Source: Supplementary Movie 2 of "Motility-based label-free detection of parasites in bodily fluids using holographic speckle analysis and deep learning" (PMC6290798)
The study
The authors build a portable lensless holographic imager to screen body fluids for parasites without labels. A laser diode (650 nm) lights a 1 mm deep capillary and an image sensor records time-varying speckle patterns, which are refocused computationally. The test parasite is Trypanosoma brucei brucei, typically about 20 µm long and 3 µm wide.

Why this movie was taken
It gives a close-up of three numbered positions in mouse blood spiked with trypanosomes and treated with a buffer that lyses blood cells but not trypanosomes. No stain is used. The opening map shows a signal computed from differences between frames (colour scale 0 to 0.03; bars 1 mm, inset 100 µm). Then, for each position, refocused amplitude (left, grey scale 0 to 1) and phase (right, -1.5 to 1.5) are shown side by side. Scale bar 20 µm. The red dashed circle is not explained; it probably marks the numbered trypanosome. Surroundings include cell debris. Recorded at about 26.6 frames per second; each clip plays three times in real time, with a printed clock.

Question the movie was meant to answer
What can be seen over time at each numbered position in the amplitude and phase images?

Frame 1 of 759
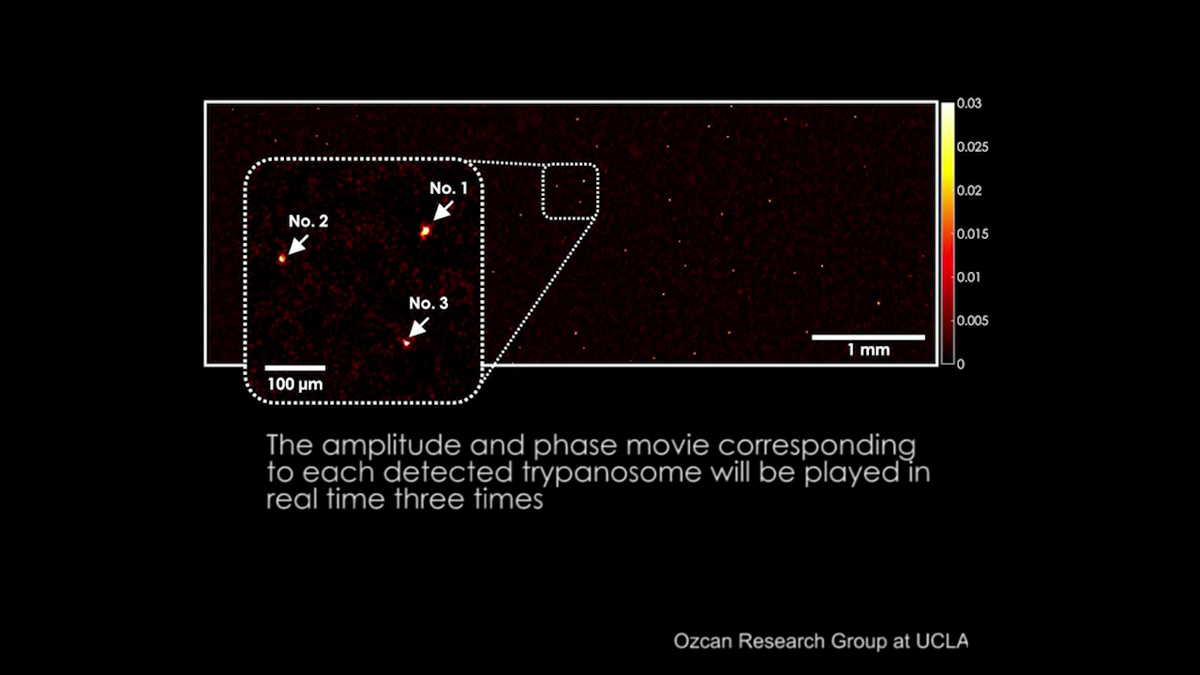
The system is *Trypanosoma brucei brucei* swimming in lysed mouse blood, where the parasites should be the only large bodies powering their own movement. Each is an elongated cell, typically about 20 µm by 3 µm, with one flagellum attached along most of its body. From other work, dynein motors bend the flagellar axoneme in waves that run mainly from tip to base, twisting the whole cell and pulling it along flagellum-first; bloodstream forms fuel this largely by glycolysis. The buffer has broken open the blood cells but spares the parasites, so the remaining debris can only jiggle or drift. Motility therefore serves as the label, and the clips will test whether each numbered position holds a beating cell.

At this point the map records local activity, not anatomy. Scattered compact spots rise well above a background mostly below about 0.005, as expected if a few active cells sit among mostly passive material. Nos. 1–3 lie roughly 200 µm apart, many body lengths, so each is probably a separate parasite. No. 1 gives the largest spot, which could reflect stronger beating, but also its depth or orientation. The map sums change over time, so it cannot yet show cell shape, beat or swimming direction.

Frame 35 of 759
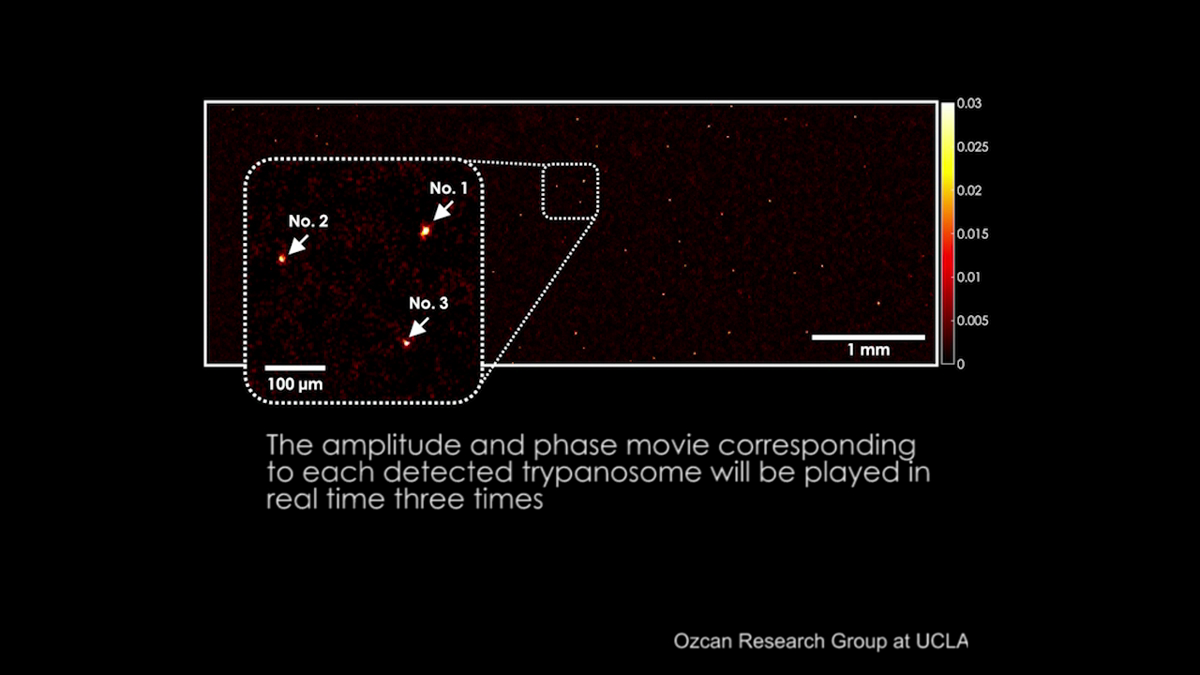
The trypanosomes show no new behaviour here. The map is a still summary of activity already recorded, and Nos. 1–3 keep the same place, size and strength, so this steadiness does not mean that the parasites have stopped beating.

The small footprint of each spot does hint at how the cells moved. Activity at each position is confined to roughly 10–20 µm, about one body length or less, with no streak leading away. If these are trypanosomes, they probably wriggled or tumbled nearly on the spot while the map was being built. In other work, bloodstream forms in thin fluid often beat vigorously with little net progress, and swim more persistently when crowded by cells or obstacles. Movement along the viewing axis, a short recording, or processing that sharpens each signal could also give compact spots.

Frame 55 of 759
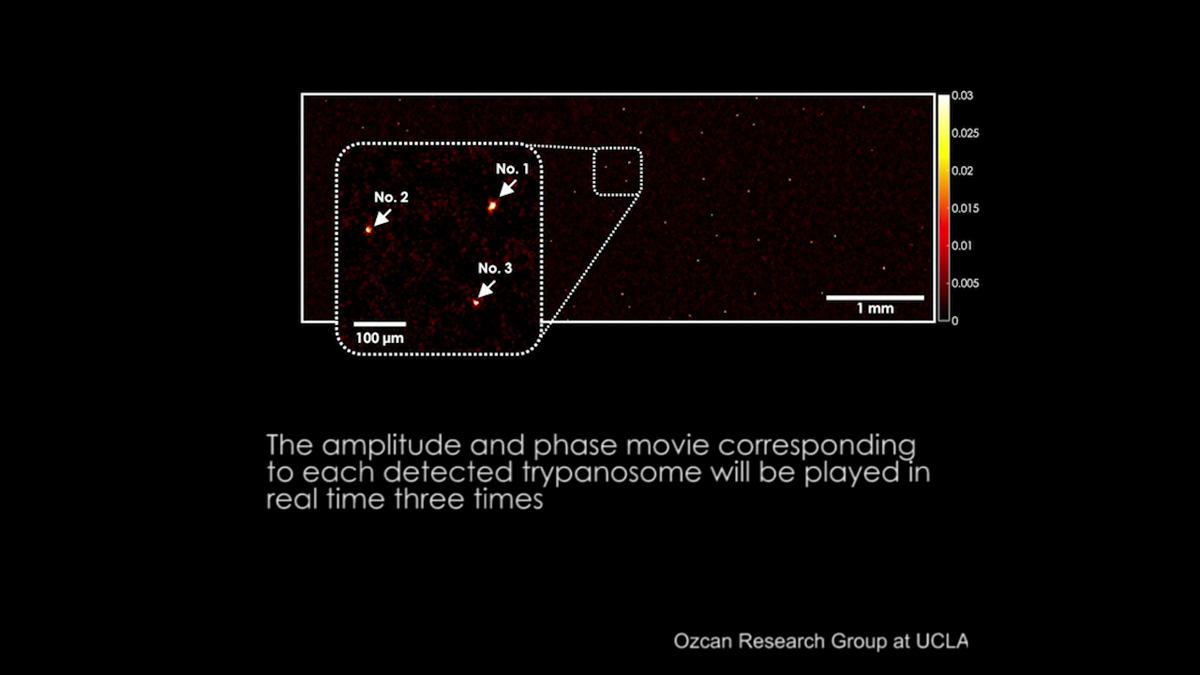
The trypanosomes show nothing new here. The summary map only shrinks on the page, its scale bars shrinking with it, and Nos. 1–3 keep their relative positions and strengths, so no parasite has swum or slowed.

The whole map does suggest how sparse the parasites are. A few dozen bright spots at most are visible over roughly 6.5 by 2.3 mm, and in a 1 mm deep capillary that is about 15 µL. If each spot is one motile cell and the full depth was sampled, the density is only a few trypanosomes per microlitre of treated sample. This is a rough guess, because the inset hides part of the field and weakly moving or poorly detected cells may be missed. At such spacing the cells probably seldom touch one another, so any beating seen in the clips should mostly reflect each cell's own flagellum and its contact with nearby debris.

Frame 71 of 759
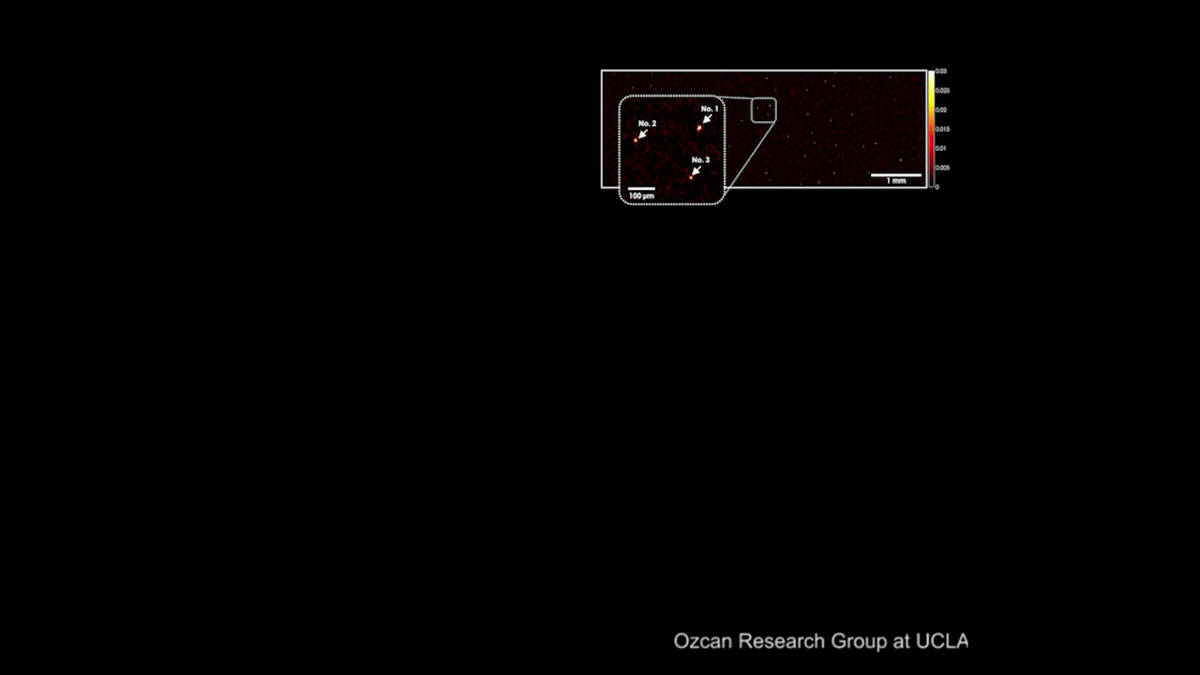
The trypanosomes show no new behaviour. The finished activity map only shrinks to make room for the clips, and Nos. 1–3 keep their relative positions and strengths. The caption calls each one a detected trypanosome, but so far that identity rests on motion alone.

The clips should add cell shape. A living trypanosome is thin and nearly transparent, so it absorbs little light at 650 nm, but its protein-rich cytoplasm delays light relative to the surrounding fluid. Phase may therefore outline the body better than amplitude, although debris can also delay light.

Timing will limit what can be said about the beat. In other work, bloodstream-form flagella beat at roughly 10–20 Hz, so about 26.6 frames per second gives only one to three samples per beat. Bending and turning of the whole cell should be readable, but the direction and frequency of individual flagellar waves probably will not be.

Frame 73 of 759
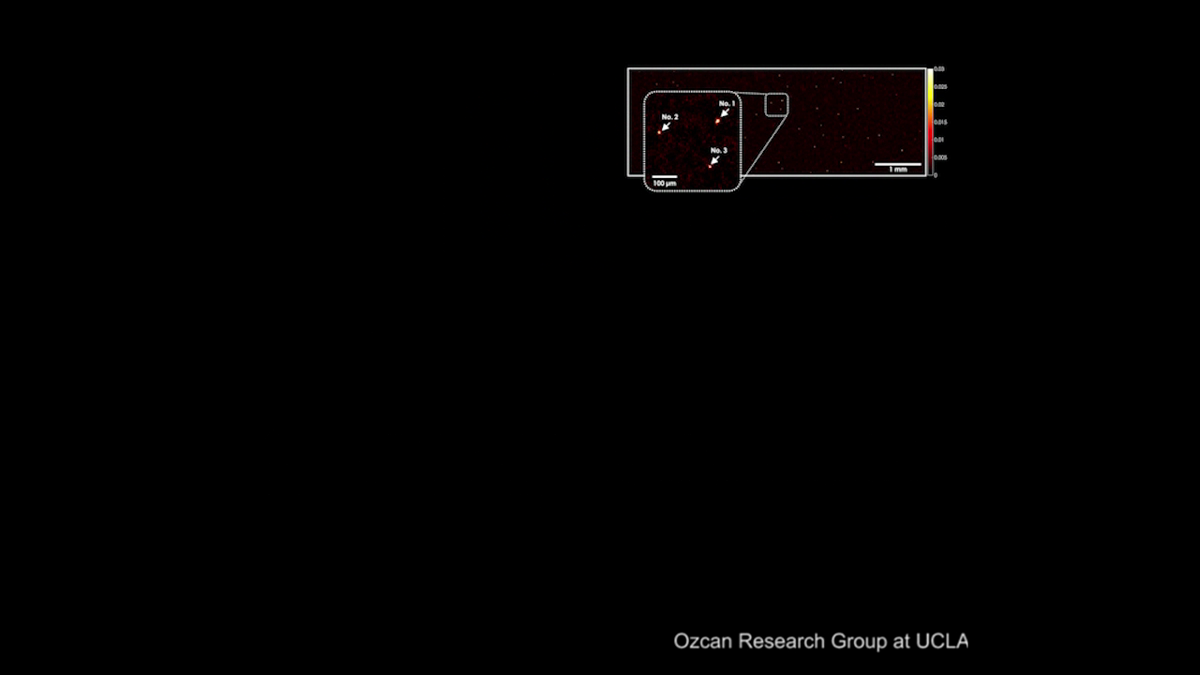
The trypanosomes show no new behaviour: the finished activity map only shrinks further, with Nos. 1–3 in the same relative positions and no clip yet on view. Nothing here tells us whether any parasite sped up, slowed or moved away.

The map does show that the active spots lie singly across the field, mostly hundreds of micrometres apart, with no obvious dense cluster. If they are trypanosomes, the cells are probably dispersed as individuals. In other work, antibodies against the surface coat can bind trypanosomes together into clumps, and the spacing gives no sign of large aggregates of that kind. A tight pair, or a dividing cell whose daughters are still joined, could still merge into one spot at this scale, so one spot need not mean exactly one cell.

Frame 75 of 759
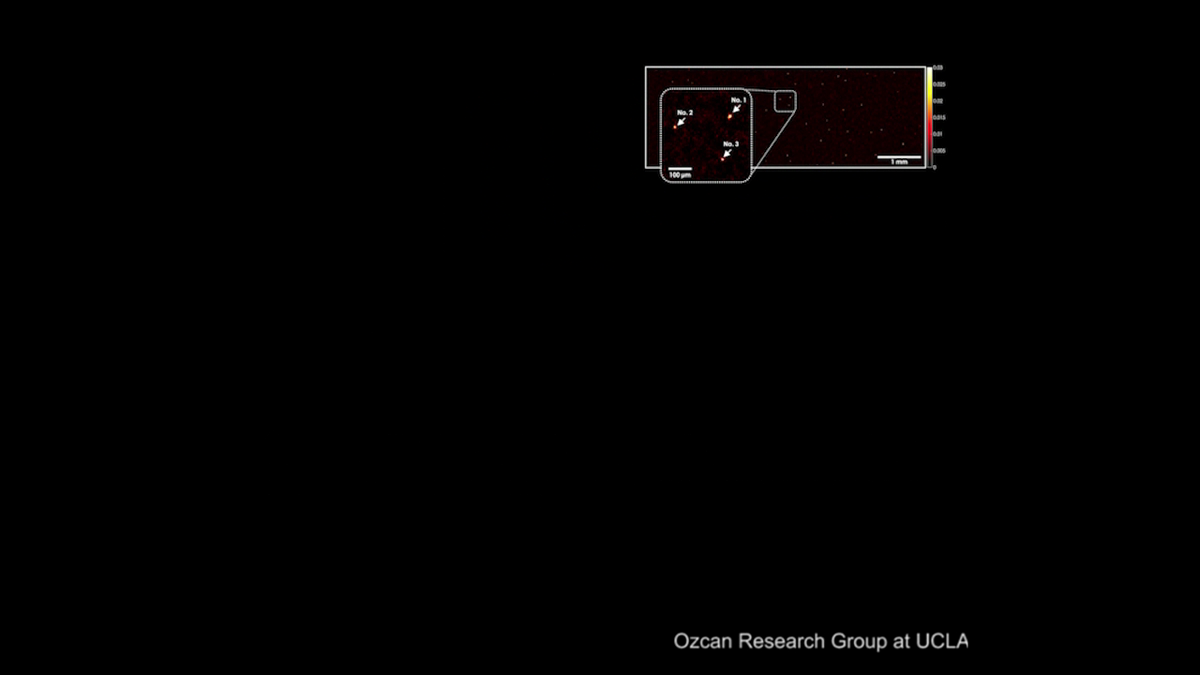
The trypanosomes show no new behaviour. The same finished map shrinks a little further, and Nos. 1–3 keep their relative positions, so this interval says nothing about whether any cell is still beating.

The weak, grainy signal between the spots probably includes lysed-cell debris moving by Brownian motion, along with sensor and speckle noise. A 1 µm fragment in watery fluid should wander only about 1 µm in a second. A beating flagellum, by contrast, can shift parts of the cell body by micrometres within a tenth of a second, repeatedly, for as long as ATP feeds its dynein motors. That difference in speed and persistence could explain why a few points stand out so far above the background. It remains an inference until the clips show a body bending at these positions.

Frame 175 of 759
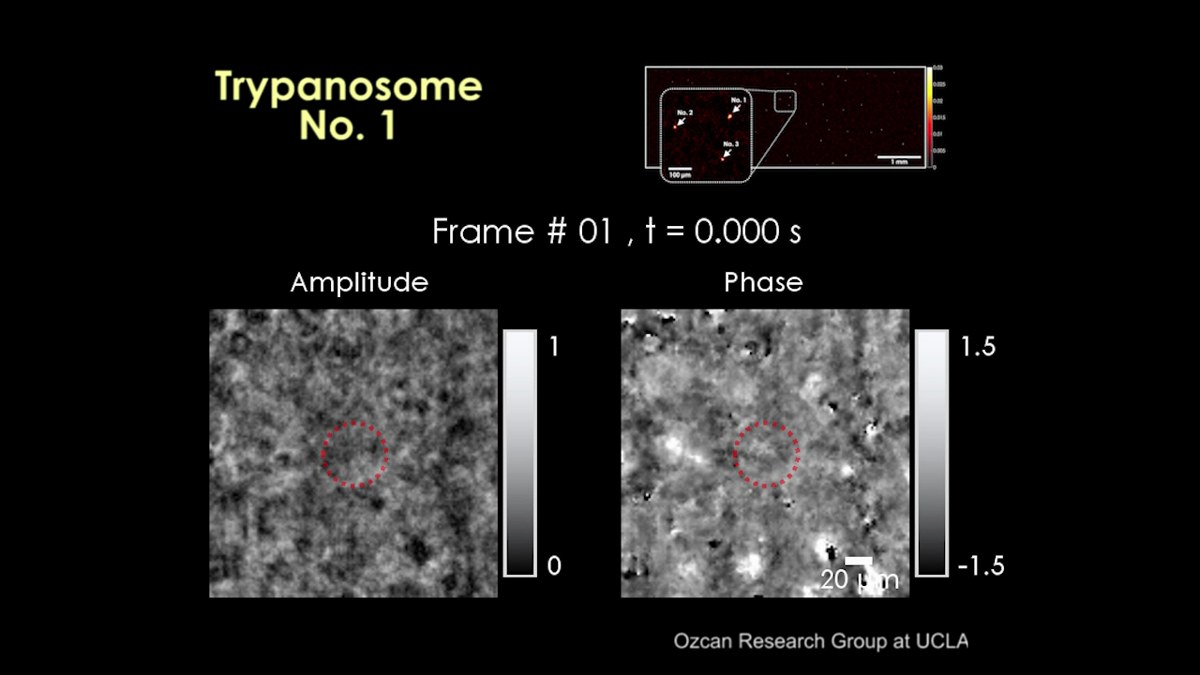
Parasite No. 1 now gets its first direct view, at 0.000 s, but its body cannot be told apart from its surroundings. Inside the circle, roughly 50 µm across, phase shows only a faint, slightly raised patch and amplitude shows only mottling, so my suggestion that phase would outline the cell better is not supported here. A 3 µm thick trypanosome should delay this light by only about 1 radian (my estimate). The background varies by a similar amount, probably because lysed-cell debris throughout the 1 mm depth scatters light into this plane. A tilted or curled body would be harder still to pick out.

Several objects outside the circle stand out more, including an elongated one to its left that could pass for a parasite by shape. They are probably debris or clumped membranes, since the map marks no comparable activity so close to No. 1. One instant shows no beating; the following frames must reveal it.

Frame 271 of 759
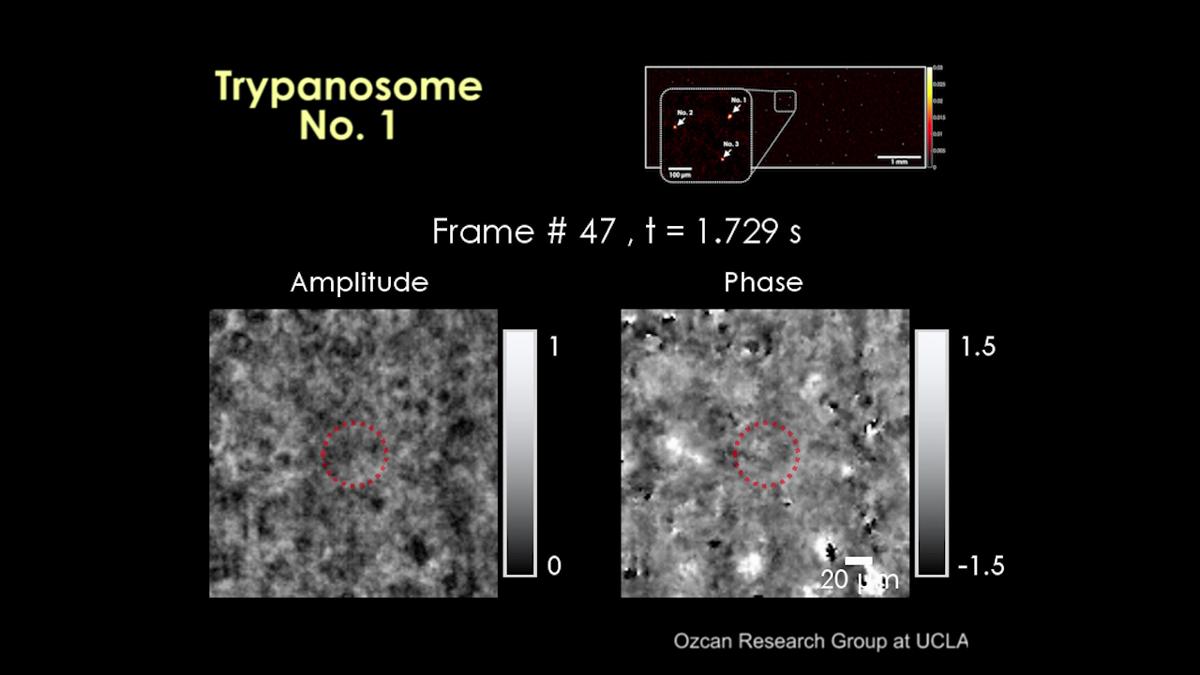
Parasite No. 1 probably bends and twists on its spot, though its whole outline stays hidden, over the full roughly 2 s clip and most of its replay. Against the steady background, phase at the circle's centre holds an elongated disturbance that swings between more and less delay and changes shape, within about 12 by 15 µm. Amplitude flickers weakly at the same place, over about 5 by 9 µm. Both are faint beside the fixed scatter from debris, so the raised phase patch looks steady by eye and no flagellum can be traced. A slender cell leaving and re-entering the same space would produce this, and it fits the compact map signal.

The larger bodies shift less than about 0.5 µm, so no appreciable flow carries material past No. 1. They probably include fragments settled on the capillary wall. The elongated object beside the circle stays rigid and, at roughly 35 µm, is longer than a typical parasite. That favours debris, though an immobile trypanosome cannot be excluded by shape.

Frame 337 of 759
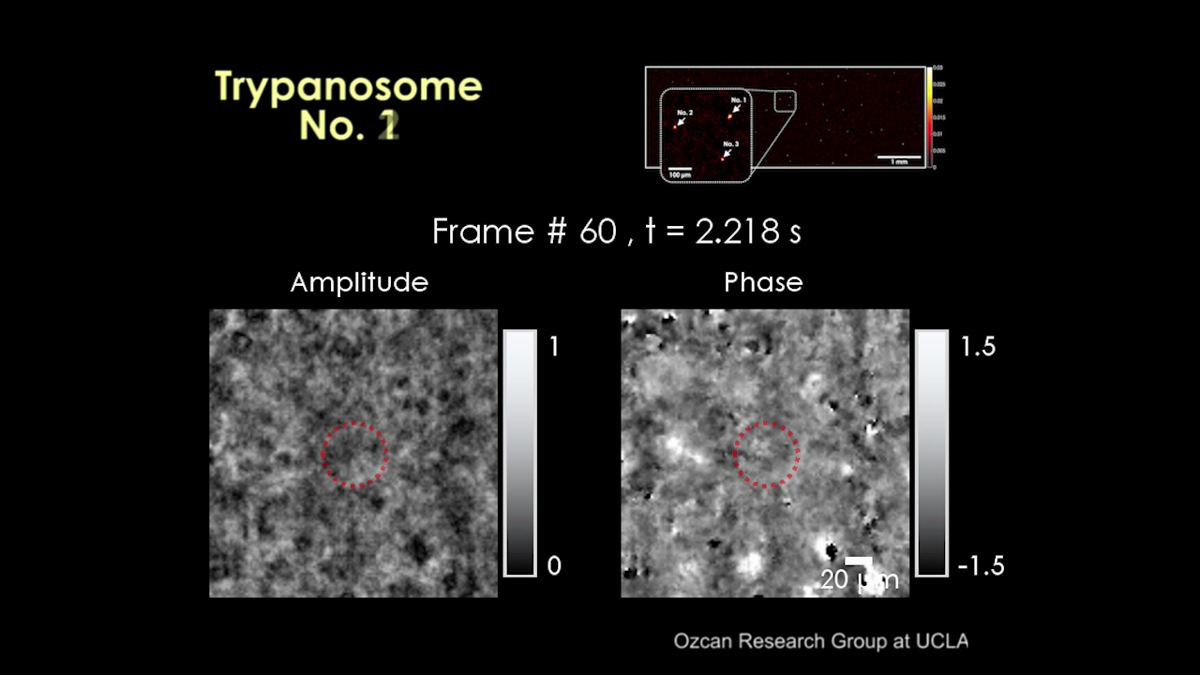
Parasite No. 1 stays in place through another replay of the same roughly 2.2 s, so the clock restart adds no new behaviour. The title is already changing to No. 2. The replay does repeat the same central changes in phase and, more weakly, in amplitude, so they belong to the recording rather than to display noise. They are also quick: about 0.3 s later the amplitude pattern at the centre has been almost wholly replaced, whereas flickering debris patches elsewhere keep about half or more of theirs. That supports a cell driven by its flagellum, although I still cannot trace a whole body.

In other work, holographic tracking of bloodstream forms gave most probable speeds near 7 µm per second for swimming cells and 3 for tumbling ones (PMC3358310). The active patch shifted only about 2–4 µm between the start and end of the clip, closer to tumbling. The flagellum is probably twisting the cell back and forth, or the cell is held by debris or the wall. Movement along the viewing axis also remains possible.

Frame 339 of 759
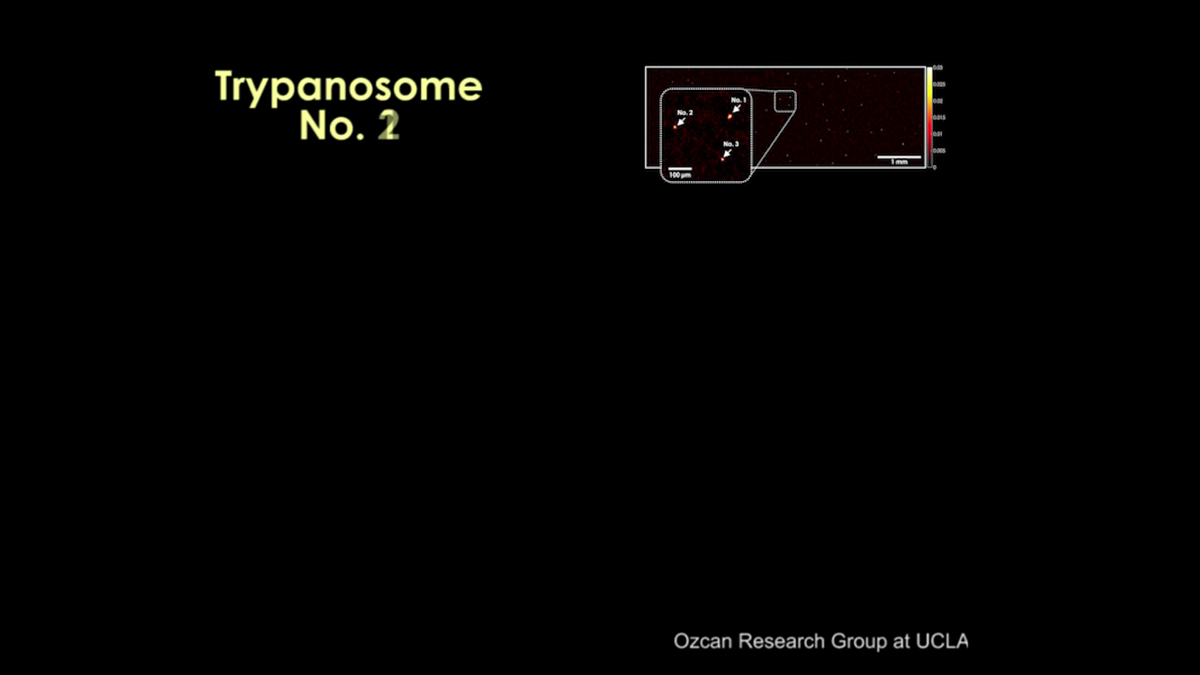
Neither parasite is on view here: No. 1's clips have been removed and No. 2's have not yet appeared, so this gap does not mean that any cell stopped beating or swam away. No. 1 therefore leaves a partial picture: strong local activity on the map, a quick elongated phase change with a weak amplitude counterpart at its centre, but no complete outline or flagellar wave in about 2.2 s of close-up.

No. 2 will be a useful comparison. It lies roughly 240 µm from No. 1 in the same lysed blood, so the two cells probably share nearly the same glucose supply, viscosity and buffer. Any difference in their motion would then more likely come from each cell's own beat, orientation, depth, or contact with debris or the wall. If rapid changes again stay inside the circle while nearby debris holds still, the case for a self-powered cell will strengthen, though a bending body would be more direct evidence.

